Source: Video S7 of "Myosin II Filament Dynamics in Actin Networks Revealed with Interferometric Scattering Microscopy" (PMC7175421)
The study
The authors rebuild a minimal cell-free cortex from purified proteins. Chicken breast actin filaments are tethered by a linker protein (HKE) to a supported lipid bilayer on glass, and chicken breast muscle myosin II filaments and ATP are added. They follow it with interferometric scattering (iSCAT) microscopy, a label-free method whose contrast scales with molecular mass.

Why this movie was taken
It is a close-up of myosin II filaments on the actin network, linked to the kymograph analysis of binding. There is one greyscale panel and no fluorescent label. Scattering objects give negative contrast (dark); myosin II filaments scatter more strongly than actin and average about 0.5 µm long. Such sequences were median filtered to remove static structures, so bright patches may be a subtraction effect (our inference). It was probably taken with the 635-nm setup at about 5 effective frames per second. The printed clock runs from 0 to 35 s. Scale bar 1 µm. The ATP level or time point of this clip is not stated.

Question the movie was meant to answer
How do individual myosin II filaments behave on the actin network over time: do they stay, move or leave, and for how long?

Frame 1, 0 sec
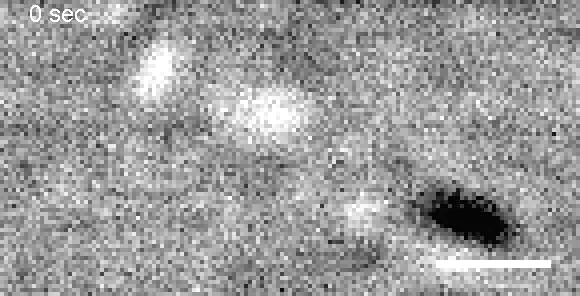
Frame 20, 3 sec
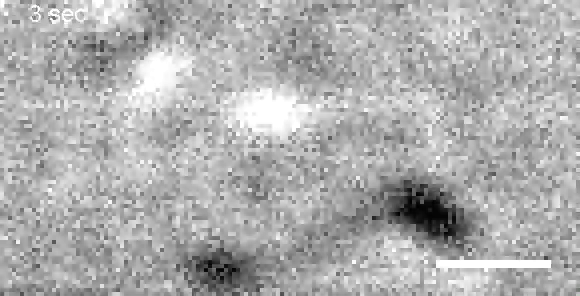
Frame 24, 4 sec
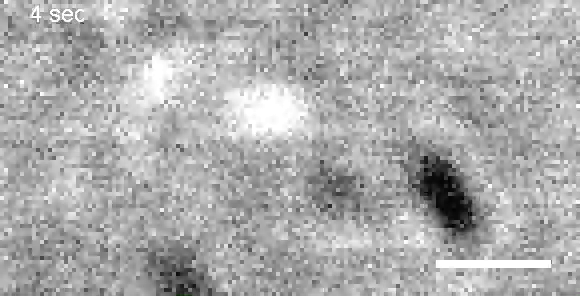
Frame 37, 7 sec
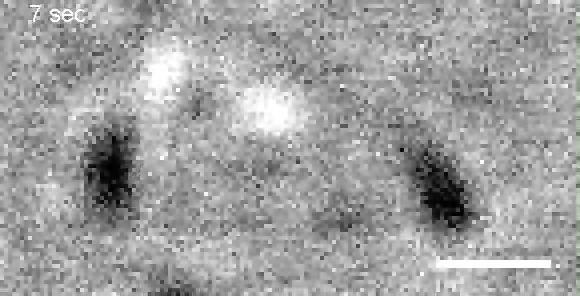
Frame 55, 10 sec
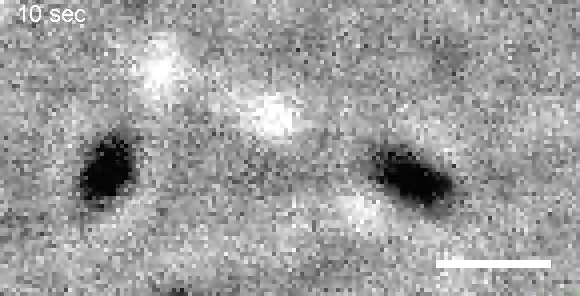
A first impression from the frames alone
Bright 'ghost' sites seem to mark long myosin stopping places that are barely occupied within this clip. Seen: two elongated bright sites, about the size of a myosin filament, are present from the first frame. They are covered for long only after about 30 s, when the two large filaments settle on them and lose contrast. Inference: a median over these 180 frames should not create the ghosts, because each site is visibly covered for well under half of the clip. The reference probably comes from a longer or shifted sequence in which these sites are mostly occupied. If so, the clip may catch the approach to an arrest much longer than 35 s, and the true dwell could exceed every lower limit in the notes. Alternatively, earlier myosins occupied the sites and left before the clip, so these would be preferred sites visited repeatedly.

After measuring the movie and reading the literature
Bright ghosts likely mark mostly occupied myosin sites
Two bright patches in this movie cannot come from filtering the shown frames and are most likely negative imprints of material, probably myosin, that lay there for most of a longer recording, though who parked there and for how long is untested.

What is missing comes first. The unfiltered frames and the subtracted median are not available, so no one has seen these sites occupied in the reference period. A control I ran on the claim that full filaments end exactly on the ghosts also came out against it.

What is seen: in one clip, 2 of 2 bright patches are present from the first frame and are filament-sized. The right one has the profile of an inverted filament, with dark side lobes; the left is clean on one side only. Both carry less signal than a free filament. They are not made by a median over the displayed frames: the sites are covered in 22-28% of them, and the clip's own median still shows them at about +55 grey levels. Video S9 validates this test, because its own median is flat. So the reference was longer or shifted, as the first reader inferred.

The right filament travels to within 0.10 um of one ghost and stays there for the last 24 or so frames. From frame 155 the right ghost stays below background in 26 of 26 frames, the left in 23 of 26. With a fixed reference, an emptied site should turn bright again; neither does. That argues that something covers each site. It does not prove that the tracked filament does so at full strength: the filament-plus-ghost model beat displaced or rotated ghosts in only 1 of 8 windows on the right and 0 of 8 on the left.

Inferred: the paper describes 2-min recordings and per-sequence medians. If that applies here, each site was dark for over 60 s in total, about 50 s of it outside the clip. Continued parking, earlier visitors, or temporary non-myosin material all remain possible. The cause of any stop (actin end, crossing, bundle) is untested, since actin has been subtracted.

The paper prints this clip and its kymograph in Fig. S2C,D with the bright bands unexplained. I also viewed Figs. 1-4, S1 and S3. Parking itself is known: nonmuscle myosin 2 filaments pause at crossings and park at actin ends in methylcellulose. What remains is a caution that stops longer than half a recording vanish from median-filtered data; published dwell axes end at 60 s. Whether any such stops were lost is unmeasured.

Verdict: a subtraction ghost, real and correctly attributed to a reference outside the displayed frames. Myosin occupancy is likely but untested, and the clip does not show that any single dwell exceeded 35 s.

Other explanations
1. Median over these 180 frames: excluded at 2 of 2 sites. Covered in 22-28% of frames; own median still +54 and +57.
2. Static dirt or static actin, present throughout: subtracts to zero, so cannot print bright. About 3%.
3. Temporary non-myosin material in the reference (actin bundle piece, aggregate): not excluded, and the sub-filament signal fits it as well. About 20%. For myosin: size and the right filament's arrival.
4. Truly bright out-of-focus objects: would have to be transient at both sites and vanish on arrival. About 3%; not excluded by the fits, because the additive test is not specific.
5. Normalisation or flat-field fault: no reason to be filament-sized with side lobes. About 3%.
6. Earlier or repeated myosin visitors: about 30%, same pixels as continued parking.
7. Filaments detach at about 30 s: disfavoured if the reference is fixed, since an emptied ghost must brighten again and does not (0 of 26 frames above background right, 3 of 26 slightly above left, at most +9 of 60). That the tracked filament itself, at full strength, covers the site is not shown.

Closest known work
Nearest opened: PMC5829915. Nonmuscle myosin 2 filaments pause at actin crossings and, in methylcellulose, 'park', accumulate at actin ends or stick at junctions. Same: long stops at fixed sites. Differs: nonmuscle isoform, fluorescence, glass-bound visible actin, crowding agent.
PMC7175421 (source, opened): same clip in Fig. S2C,D; tau2 about 12 s; stalled mode drawn; ghosts unexplained.
PMC3545444 (opened): muscle myofilaments on membrane-bound actin, longer dwell at low ATP; the passages read do not treat parking sites.
PMC5461480 (opened): myosin Va liposomes, 5% stay or detach at crossings.
PMC7472150 (abstract only): subtraction ghosts are a known imaging problem.
Left as new: only the reading of these 2 ghosts as occupancy marks, and the censoring caution it implies.

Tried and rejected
Own-clip median as source: rejected. Repeated or spliced frames: none seen, frame differences 23.7-32. Additive filament-plus-ghost fit: looked favourable for the right site but failed the rotated/shifted ghost control, so it is withdrawn as evidence that the filament fades by cancellation alone. Left site: failed with both templates. My earlier statement that the left filament leaves its site after settling is withdrawn for frames 155-180: the ghost never re-brightens beyond +9; before that, in frames 131-154, it reached +29. The left-filament summary failed with a script error after its rows printed. S9 ghosts cannot be tied to single filaments. No actin map of the sites is possible from filtered images.

